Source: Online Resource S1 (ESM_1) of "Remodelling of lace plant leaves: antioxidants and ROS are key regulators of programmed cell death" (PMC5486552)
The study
The lace plant (Aponogeton madagascariensis) is an aquatic monocot that makes holes in its leaves by developmental programmed cell death (PCD). The authors test whether antioxidants and reactive oxygen species (ROS) take part, using whole plants, live imaging, staining and protein assays.

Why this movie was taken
It compares whole areoles (the leaf areas between longitudinal and transverse veins) in detached early window stage leaves, the stage when PCD is active. Four panels: control (top left, water), antioxidants (top right, 400 µg/ml ascorbic acid plus 200 µg/ml cysteine), 1 mM H2O2 (bottom left) and 5 mM H2O2 (bottom right); H2O2 is the ROS treatment. Compound light microscopy; no stain or fluorescent marker is mentioned for this imaging. Red colour is natural anthocyanin pigment; the leaves also contain chlorophyll. Leaves were filmed 12 h daily, remounted every 6 h and kept in the dark overnight, so jumps in position or focus may occur. The printed clock (T) runs from 0 to 120 h. Scale bar 100 µm.

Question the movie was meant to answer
How do the cells of an areole change over time, where and when do they die, and does this differ between treatments?

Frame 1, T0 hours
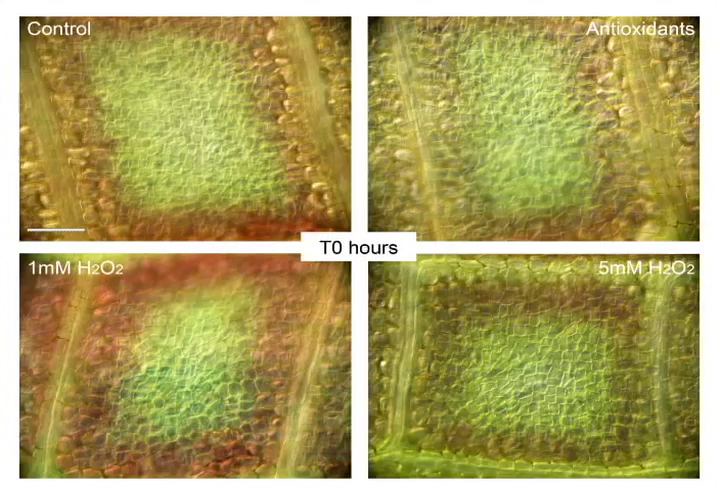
The leaf is deciding, cell by cell, which part of each areole to discard. Each panel shows one areole, a patch of epidermis and mesophyll framed by veins. In other lace plant work, PCD begins near the areole centre and spreads outward, stopping four to five cells from the veins (PMC3466136). Condemned cells lose anthocyanin, which lies in mesophyll vacuoles under the epidermis (PMC4302576), then chlorophyll, before the protoplast collapses and the wall is degraded, opening a perforation.

That gradient is already set up in all four areoles. Central cells have lost most visible anthocyanin but keep chlorophyll, so they are probably in early PCD, while cells toward the veins retain anthocyanin and are the likely survivors. The central walls still form a continuous mosaic, with no tear or hole, and no clearly collapsed cells are visible.

The treatments test whether ROS help drive this death. Ascorbic acid and cysteine should scavenge ROS and might slow or block it; added H2O2 might hasten it or, at a high enough dose, kill cells that normally survive. The areoles already differ: both H2O2 areoles start with a cleared centre about two-thirds the area of the control's, and the 1 mM one has a strongly pigmented border. Such differences at T0 probably reflect leaf-to-leaf variation, so each areole is best judged against its own start.

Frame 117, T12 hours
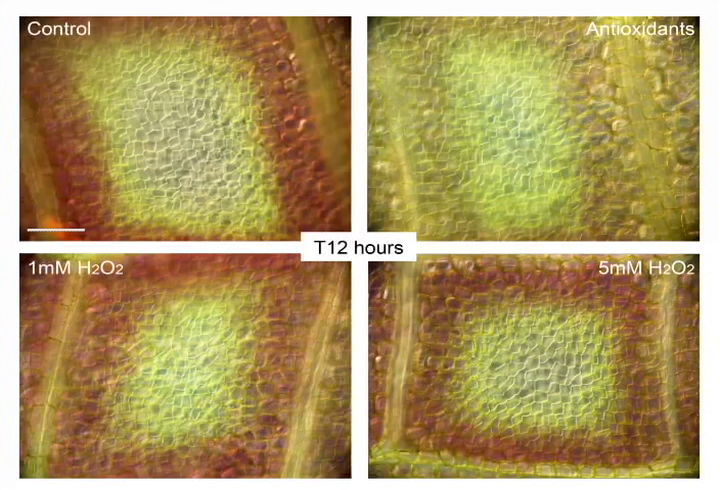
The control's central cells have moved into a later stage of PCD: most of them are now pale, having lost the chlorophyll they held at T0 (core colour saturation is down by about 40%). A ring of cells around them is still green but lacks visible anthocyanin, and pigmented cells lie beyond it toward the veins. The death gradient therefore now has three zones, with the most advanced cells innermost. The dying cells are probably dismantling their chloroplasts, with uptake into the vacuole a likely route. Their walls still form an unbroken mosaic, so no perforation has opened.

The 5 mM H2O2 areole has a similar, smaller pale core. The 1 mM and antioxidant areoles have both paled only modestly and about equally, by roughly 15%. Slowing by antioxidants would fit ROS promoting PCD, but the 1 mM areole lags just as much and neither H2O2 areole has outpaced the control, so there is no simple dose effect yet.

Border cells look more strongly pigmented in the control and both H2O2 areoles but not in the antioxidant one, suggesting anthocyanin is retained or accumulating there. The veins shift in tint as well, so lighting and focus could contribute.

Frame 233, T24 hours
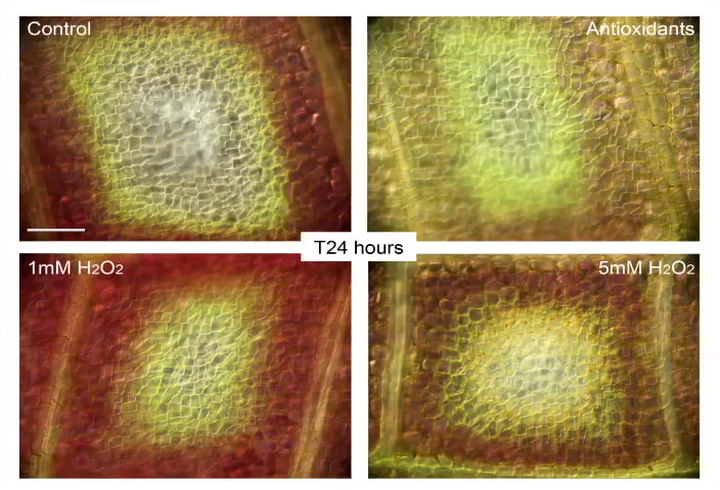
The control areole's PCD front has advanced outward: cells that were green at T12 are now pale, leaving only a thin green rim inside the pigmented border. Its innermost cells have turned whitish and their outlines blurred, probably because protoplasts are collapsing and the dead tissue is leaving the focal plane. No definite hole is visible.

The 5 mM H2O2 areole has changed differently. Its core has turned yellowish-white and hazy, surrounded by yellow-tinged cells where green ones stood before, and small orange-brown specks dot that surround; the close-up movie of the same areole shows the specks inside cells. Strong oxidant may be bleaching chlorophyll and leaving clumped plastids or oxidised phenolics, although this cannot be separated by colour alone from faster normal PCD.

The antioxidant areole has begun to clear in the middle but keeps a broad green zone, so its PCD appears slowed rather than stopped. The 1 mM core has paled by about the same amount, 25–30% of its starting colour against about 60% in the control, so this dose still shows no acceleration. Its border looks redder, perhaps from anthocyanin accumulation, but its veins share the tint, so lighting may contribute.

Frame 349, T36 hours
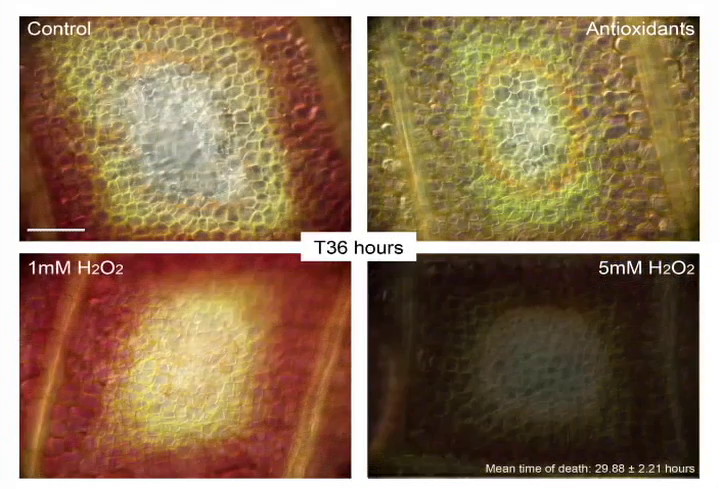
The 5 mM H2O2 areole has reached death first: its panel is now dimmed and labelled with a mean time of death of 29.88 ± 2.21 h. The criterion is not printed; the companion movie's legend says leaves were recorded until all PCD cells had terminated, so the time probably refers to the last PCD cells rather than the first to collapse. Under the dimming its core keeps the same cells, less yellow than at T24, with an orange-tinged margin.

The control's central cells have lost their outlines and merged into a wrinkled, greyish-white patch, which fits collapse of dead cells, though no clear hole has opened. Around it a broad band of intact, walled cells is fading to pale yellow-green.

Antioxidant-treated central cells are paler too, with mostly clear walls and a wide green surround. In the close-up of this areole the innermost protoplasts already look wrinkled, so collapse is just starting, behind the control. An orange-brown rim, absent at T24, now encircles their core, and more faintly the control's; it fills whole cells, so oxidised phenolics are a better guess than plastid carotenoids.

The 1 mM areole looks yellowish and hazy, but the view is softly focused, so this shows some pigment loss and not collapse. It is still greener than the control relative to its start.

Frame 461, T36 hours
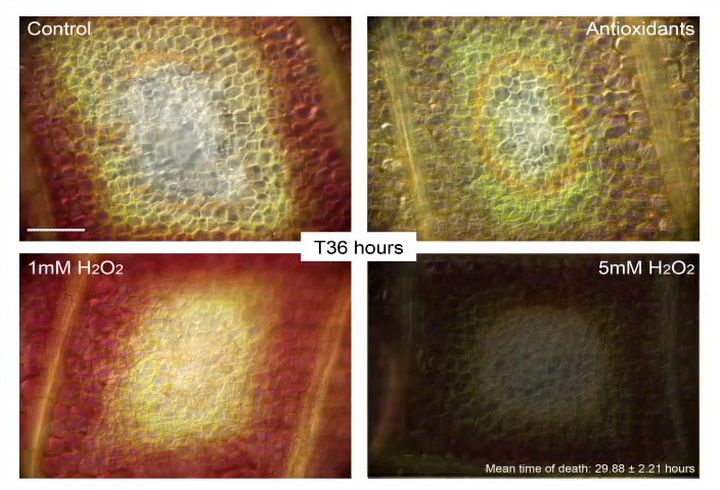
None of the areoles takes a new step in PCD here: the same T36 pictures are still being shown, so this stillness says nothing about the rate of death. The control keeps its collapsed, whitish centre inside a yellow-green band of walled cells, and the antioxidant-treated core keeps its pale cells within the orange-brown rim and green surround.

The 1 mM H2O2 areole's cell walls can be traced across much of its yellowish core despite the soft focus. Its haze is therefore mainly defocus, with no evidence of collapse, although some chlorophyll loss stands.

The dimmed 5 mM areole also retains cell outlines across its core, with no visible hole. Its cells thus seem to have died before their walls were dismantled. That need not mean an abnormal death: in other lace plant work, wall disappearance begins only about six hours after plasma membrane collapse and is nearly complete within 24 h (PMC3466136), and the printed mean death time is only about six hours earlier.

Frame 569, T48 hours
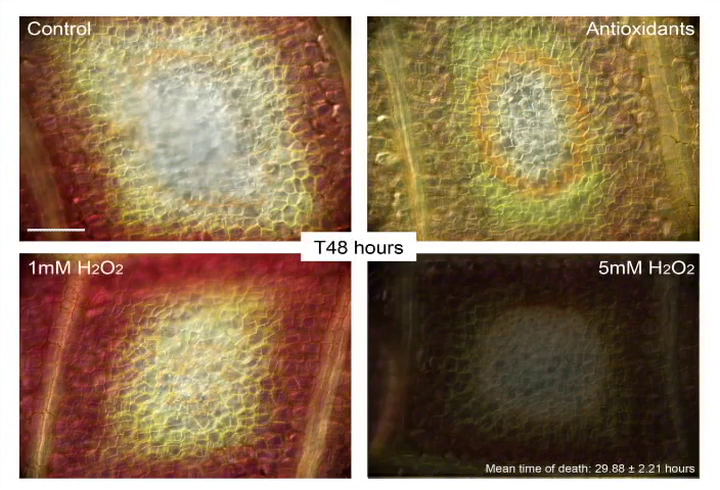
The control areole's dead centre is breaking down further: the wrinkled, collapsed cells seen at T36 have given way to a smooth, whitish patch with almost no cell outlines. Continued wall loosening and loss of dead contents could produce this, but the patch is also out of focus, so an open perforation cannot be claimed. The surrounding band has faded from yellow-green toward pale yellow while keeping its walls, suggesting that chlorophyll loss is spreading outward ahead of wall breakdown.

The antioxidant-treated core has lost most of its remaining green tint and is about the same size. Its walls can still be traced, but the cells now look finely wrinkled, and the close-up of the same areole shows shrunken, folded contents inside standing walls across the core. Its protoplasts have therefore probably collapsed between T36 and T48, about 12 h after the control's, while the walls remain. The orange-brown rim is stronger, marking a sharp boundary with the still-green cells outside.

The 1 mM H2O2 areole shows crisp, walled cells with some yellow-green pigment. Its core has lost about 45% of its starting colour, less than the antioxidant core (about 55%) or the control's (about 80%), so in this areole the dose has brought no visible acceleration.

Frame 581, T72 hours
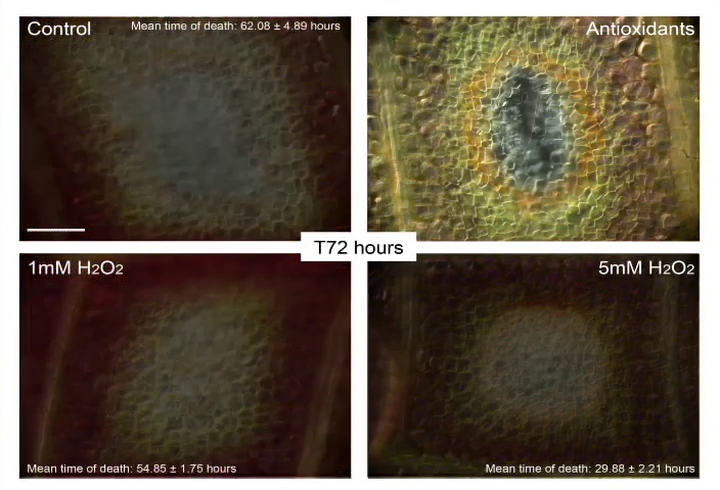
The antioxidant-treated areole, now the only one not marked dead, has entered the wall-breakdown phase of PCD. Its innermost cells, collapsed inside standing walls at T48, have become a dark, wrinkled mass with few readable outlines. Loss of walls within a day of protoplast collapse fits other lace plant work (PMC3466136); the dark cleft could be sunken tissue or an early tear, so a perforation is not certain. The mass fills nearly the same cells as the pale core did and stays within the orange-brown rim, while most cells outside remain walled and partly green. The living tissue has also grown: the same cells now lie about 10% farther apart across the areole and 5% along it. Scavenging ROS thus seems to delay PCD without abolishing it or its spatial limit.

The printed mean death times now give an order: 5 mM H2O2 (29.88 h), 1 mM (54.85 h), control (62.08 h). The 5 mM time supports ROS promoting death; the 1 mM and control ranges almost touch, so that difference is modest, and this 1 mM areole was behind the control at T48. The newly dimmed control and 1 mM panels repeat their T48 pictures, so they show nothing of wall breakdown after death.

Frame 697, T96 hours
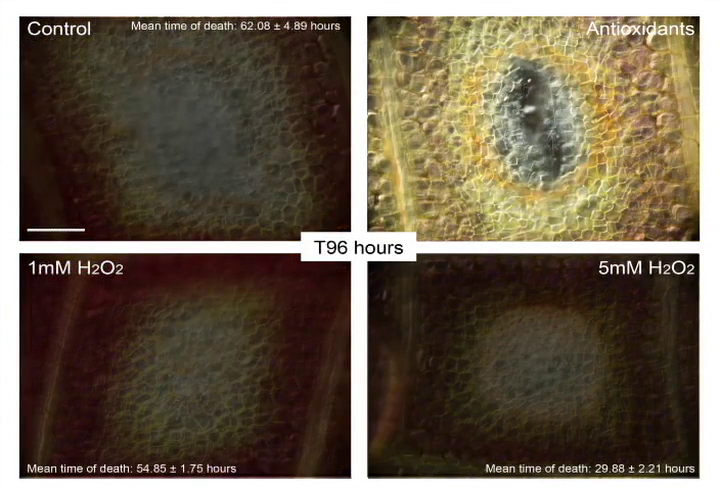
The antioxidant-treated areole is extending chlorophyll loss into the ring of cells around its collapsed core. The band that was still green at T72 is now mostly pale yellow, yet its cells keep crisp walls, so loss of pigment is again running ahead of collapse, as in the control at T48. Chloroplast breakdown, from late PCD or general senescence of the detached leaf in the dark, could explain this. The veins also look brighter and yellower, so changed lighting exaggerates the fading.

The core itself has widened by about 15%, of which about 4% is expansion of the tissue; the rest, less than one cell on each flank, is probably edge cells joining it. Collapse remains confined by the orange-brown rim, which is now paler and more diffuse. Inside, the dead tissue is greyer and a dark cleft runs more continuously along its length. With this relief-like contrast an open gap could look dark, so the cleft may be a tear or folded, sunken tissue.

This areole still carries no death time, although its core has long collapsed. If the endpoint is loss of all PCD cells, the still-walled cells around the core could explain this.

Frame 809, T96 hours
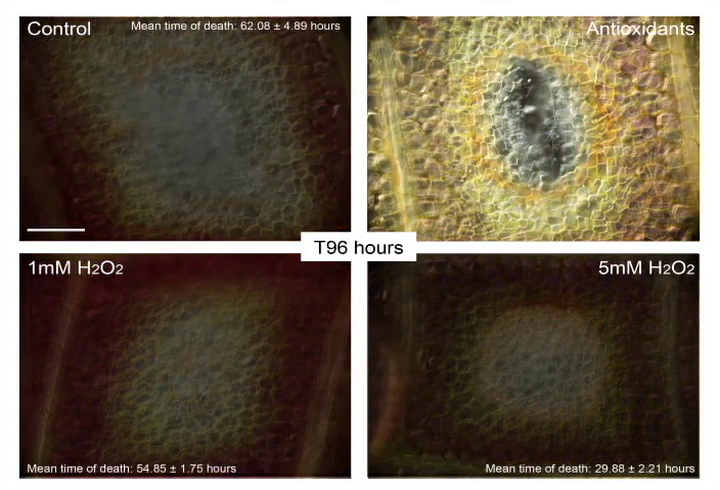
The antioxidant-treated areole takes no visible new step in PCD here. Its collapsed core keeps the same outline and dark cleft, and the pale yellow ring around it keeps its walled cells, with no new cells collapsing across the orange-brown rim. The clock still reads T96 and the picture is the same one, so this stillness cannot show that the death programme has stopped. The three dimmed areoles are held images and report nothing new.

The core has looked collapsed since T72, yet this treatment still carries no death time. The printed times are means, presumably over several areoles, so this areole need not match its group's mean, and the endpoint is probably the loss of all PCD cells. The better support for delay within this movie is that the control's core had collapsed with its outlines gone by T36, whereas these central cells still had standing walls at T48.

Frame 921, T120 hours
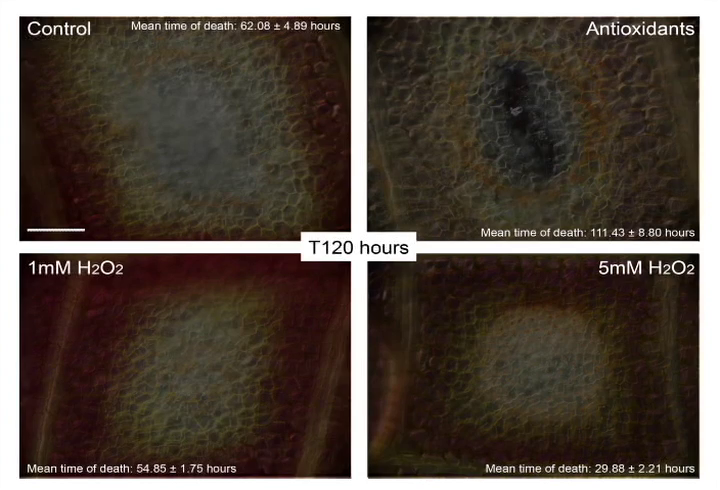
The antioxidant-treated areole has now reached its marked death, completing the comparison: its mean of 111.43 ± 8.80 h is about 1.8 times the control's 62.08 h. With 5 mM H2O2 far earlier and 1 mM slightly earlier, the order supports ROS promoting death and scavenging delaying it.

The core has hardly widened since T96. Polygonal wall outlines now show clearly on both sides of the cleft, so these cells have probably lost their protoplasts while much of their wall persists. The cleft ends sharply against them, perhaps a tear; allowing for the dimming, it is about as dark relative to its flanks as at T96, so it has not clearly deepened.

Outside the rim, cells keep their walls and have lost a little more of their greenish tint. Because this core had collapsed by T72, the death time probably counts the last PCD cells around it, or this areole may simply have run ahead of its group's mean.

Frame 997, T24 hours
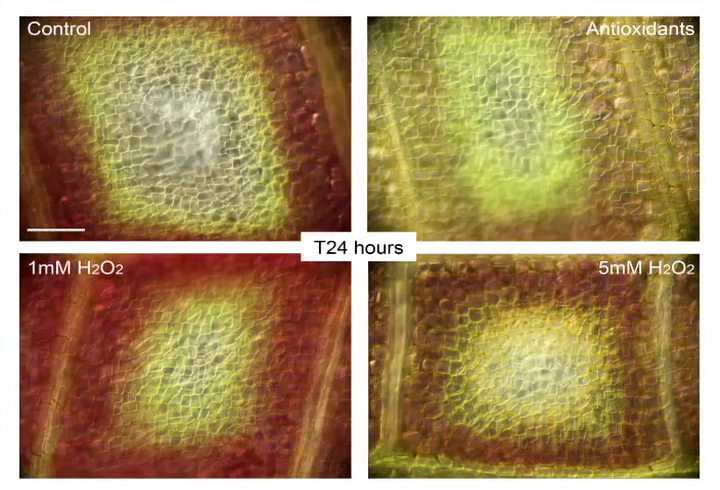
The areoles have not recovered from death: the movie has restarted, and the clock again reads T24, so the intact green tissue is the same early PCD seen before, not regrowth.

The replay does show how early fate is set. In the antioxidant areole, the patch of cells already losing chlorophyll at T24 lies within the area that ends as the collapsed core, and the 5 mM H2O2 areole's pale core also roughly matches its final one. The control differs, since its pale zone at T24 is wider than the whitish patch it ends with. Early pigment loss therefore marks where PCD is most advanced, but does not by itself mean a cell will collapse by T120.

Between T0 and T24, border cells redden clearly in the control and both H2O2 areoles but hardly in the antioxidant one. In other lace plant work, antioxidants lower anthocyanin and ROS in dying cells track anthocyanin in their surviving neighbours (PMC9934333), so ROS-driven accumulation could explain this, although the veins shift in tint too and starting pigment differs.

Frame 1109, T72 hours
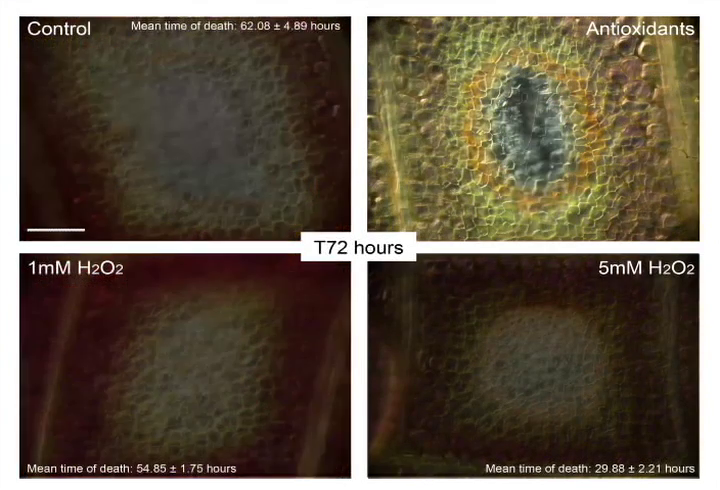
The replayed interval separates steps in PCD: the areole first marks a boundary, then loses the cells inside it. In the antioxidant areole, the orange-brown rim is absent at T24 but present by T36, while the cells it encloses still have standing walls at T48, though the close-up shows their contents already collapsed. Those cells are a dark, wrinkled mass by T72, confined within the rim. The rim therefore appears about when the first central protoplasts collapse, and forecasts the extent of wall loss. Phenolic oxidation in cells at the edge of the death zone is a plausible cause, but whether the rim actually limits death is unknown. In the control, a fainter rim is first seen at T36, alongside collapse that has already lost the cell outlines.

The 1 mM H2O2 panel is marked dead at T72 but repeats its T48 picture, so its visible cell mosaic says nothing about how its cells died. The collapsed antioxidant areole is not yet marked dead, which fits an endpoint of all PCD cells rather than first core collapse.

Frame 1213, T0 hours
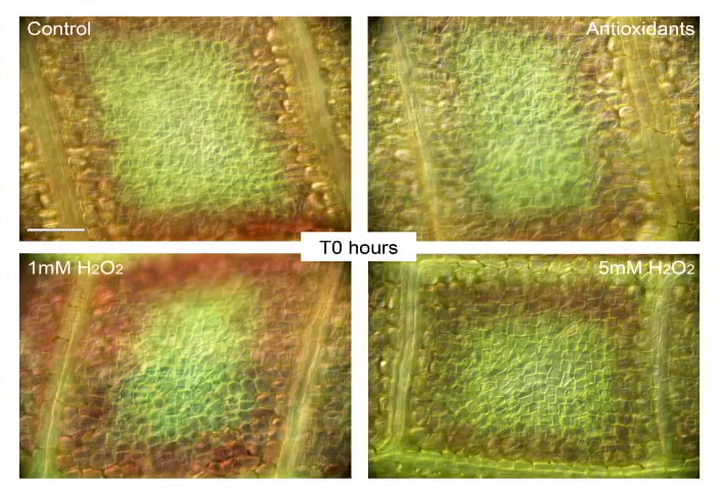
The areoles have not regained chlorophyll or rebuilt dead cells: the movie reached T120 and looped to T0, so this is the starting state again.

Before looping, the antioxidant-treated core broadened sideways from T72 to T120 by about a fifth. Expansion of the tissue accounts for about 5% of this, so a few more edge cells, less than one cell per flank, have probably collapsed. Its steps at clock changes reflect sparse time points, not sudden death.

Set against the original anthocyanin-poor patch, the core ends as roughly its central 30%, and many once-green cells outside it still have walls at T96. Anthocyanin loss therefore marks a wider zone than collapse had reached, and the T0 note's early-PCD label may not fit all those cells.

The leaf keeps growing around its dying centres. In the antioxidant areole the same cells lie about 25% farther apart across and 20% along by T72 than at T0, so its veins separate too. The H2O2 areoles also expand, by roughly 6–12% before their pictures are held, so growth is not peculiar to antioxidants; that areole is simply alive and filmed for longer.

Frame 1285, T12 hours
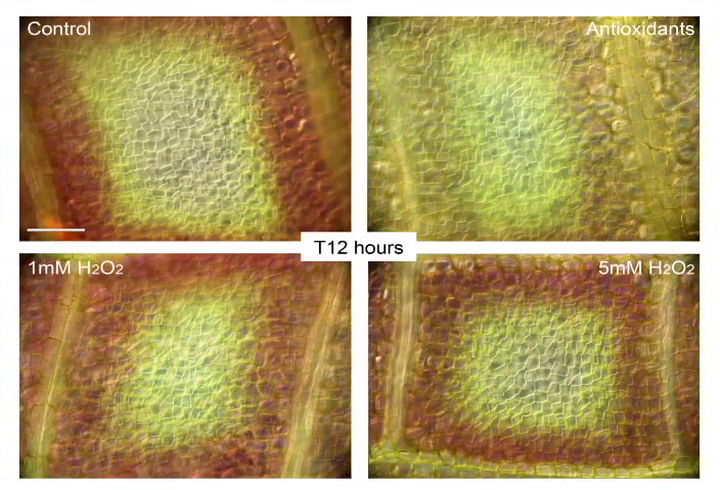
The replay of the first 12 h shows chlorophyll loss proceeding inside a patch whose outer limit is already set. In the control and 5 mM H2O2 areoles, the innermost cells go from green to grey with their walls intact, yet the boundary between the anthocyanin-poor patch and the pigmented cells hardly moves. The outer limit was therefore probably fixed before T0, and PCD is now deepening from the centre within it. The 1 mM and antioxidant cores pale less.

Border cells redden strongly in the control and 5 mM areoles and more modestly in the 1 mM one, which started redder, but hardly in the antioxidant areole. Added H2O2 is clearly not needed for reddening, so the leaf's own ROS may promote anthocyanin build-up that antioxidants suppress, as antioxidants do in other lace plant work (PMC9934333). The veins shift in tint nearly as much as the borders in the control and 5 mM areoles, and focus differs near the control's veins, so imaging exaggerates the gain.

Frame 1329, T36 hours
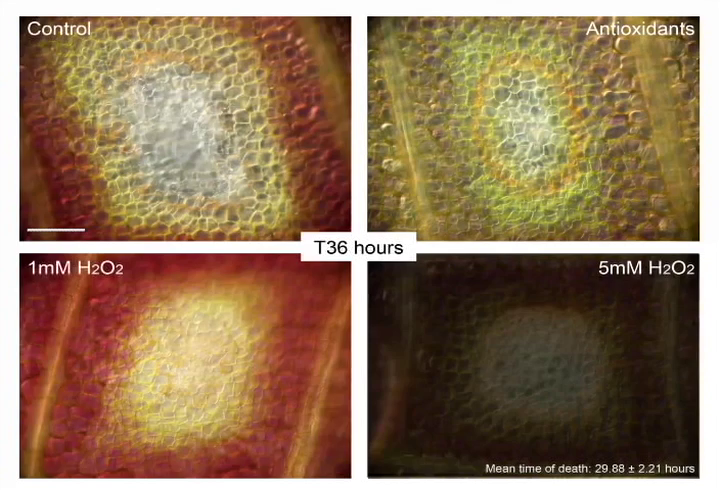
The 5 mM H2O2 areole marks out its death zone first. By T24 a yellow band already edges its pale core, dotted with orange-brown specks that the close-up places inside cells, whereas the control and antioxidant rims appear only at T36 and the 1 mM areole shows none. The two margins differ: in the antioxidant rim whole cells are filled with orange-brown pigment, while at 5 mM it is punctate. Strong oxidant may bleach chlorophyll and leave clumped plastids or precipitated phenolics there, and this areole is marked dead by T36 with its core still walled. The 1 mM core meanwhile keeps its green through T24, then yellows.

Between T24 and T36 the control's centre goes from a small whitish patch to a broad, structureless one, so collapse has spread among cells that had already paled. The antioxidant rim forms in this same interval: the close-up shows the same cells in focus at T24, still green and without orange. Cells around the cores show the same outlines at T24 and T36, so their more polygonal look is mainly sharper contrast, added to some growth since T12.

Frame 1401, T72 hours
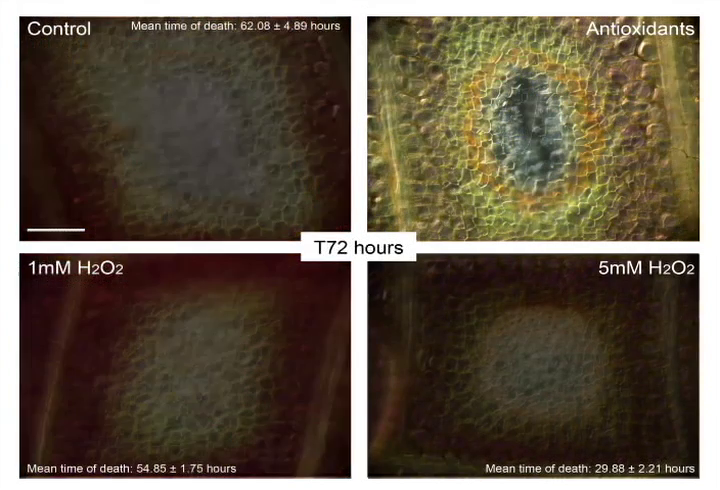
The antioxidant-treated areole carries its core through collapse later than the control. The control's centre is a small whitish patch at T24 and structureless by T36. The antioxidant core still has traceable walls at T48, with contents that the close-up shows collapsing between T36 and T48, and is a dark, wrinkled mass by T72. Protoplast collapse was therefore delayed by roughly 12 h, and loss of wall outlines by about 12 to 48 h, between these two leaves, without relying on the printed times.

Pale, walled cells still separate the dark mass from the orange-brown rim, so collapse has not filled the rimmed area. The rim sits about a fifth farther out across the areole at T72 than at T48, and expansion of the tissue accounts for about half of this. Relative to the cells it moves by only about half a cell, so it stays in nearly the same cells and remains a fairly fixed margin.

The dimmed 1 mM H2O2 panel repeats its T48 picture, so it adds nothing about that areole's collapse.

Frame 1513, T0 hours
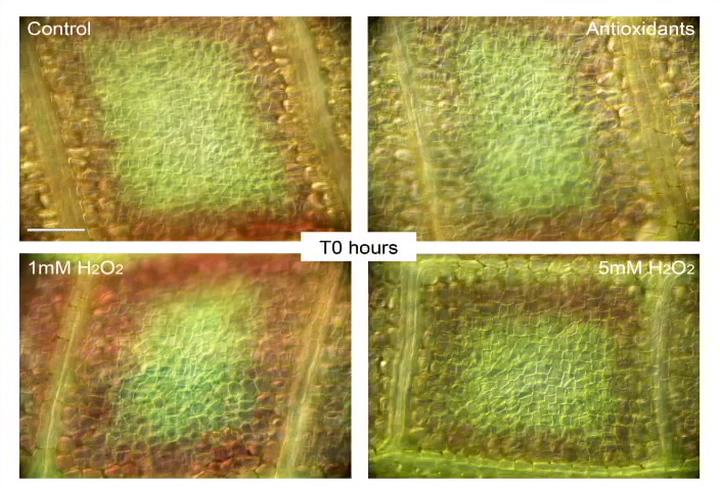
The areoles have not revived: the movie passed T120 and looped to T0, so the green, walled tissue is the starting state again.

Before the loop, the antioxidant-treated areole came closer to filling its marked death zone. Between T72 and T96 its grey core broadened sideways by about 15% but lengthened by only half that, taking in many of the pale, walled cells that had separated it from the orange-brown rim. The tissue itself expanded by only 2–4%, so most of this broadening is recruitment of flanking cells. Those cells probably lost turgor and contents while keeping much of their wall.

From T96 to T120 the core's outline nearly held and the cleft kept about the same darkness relative to its flanks, so any further change was inside dead tissue, perhaps wall loosening or clearing of contents. Collapse thus stopped at or near the rim over these two days, although cells outside had lost much of their green by T96, again showing that pigment loss alone does not predict collapse within the filmed period.

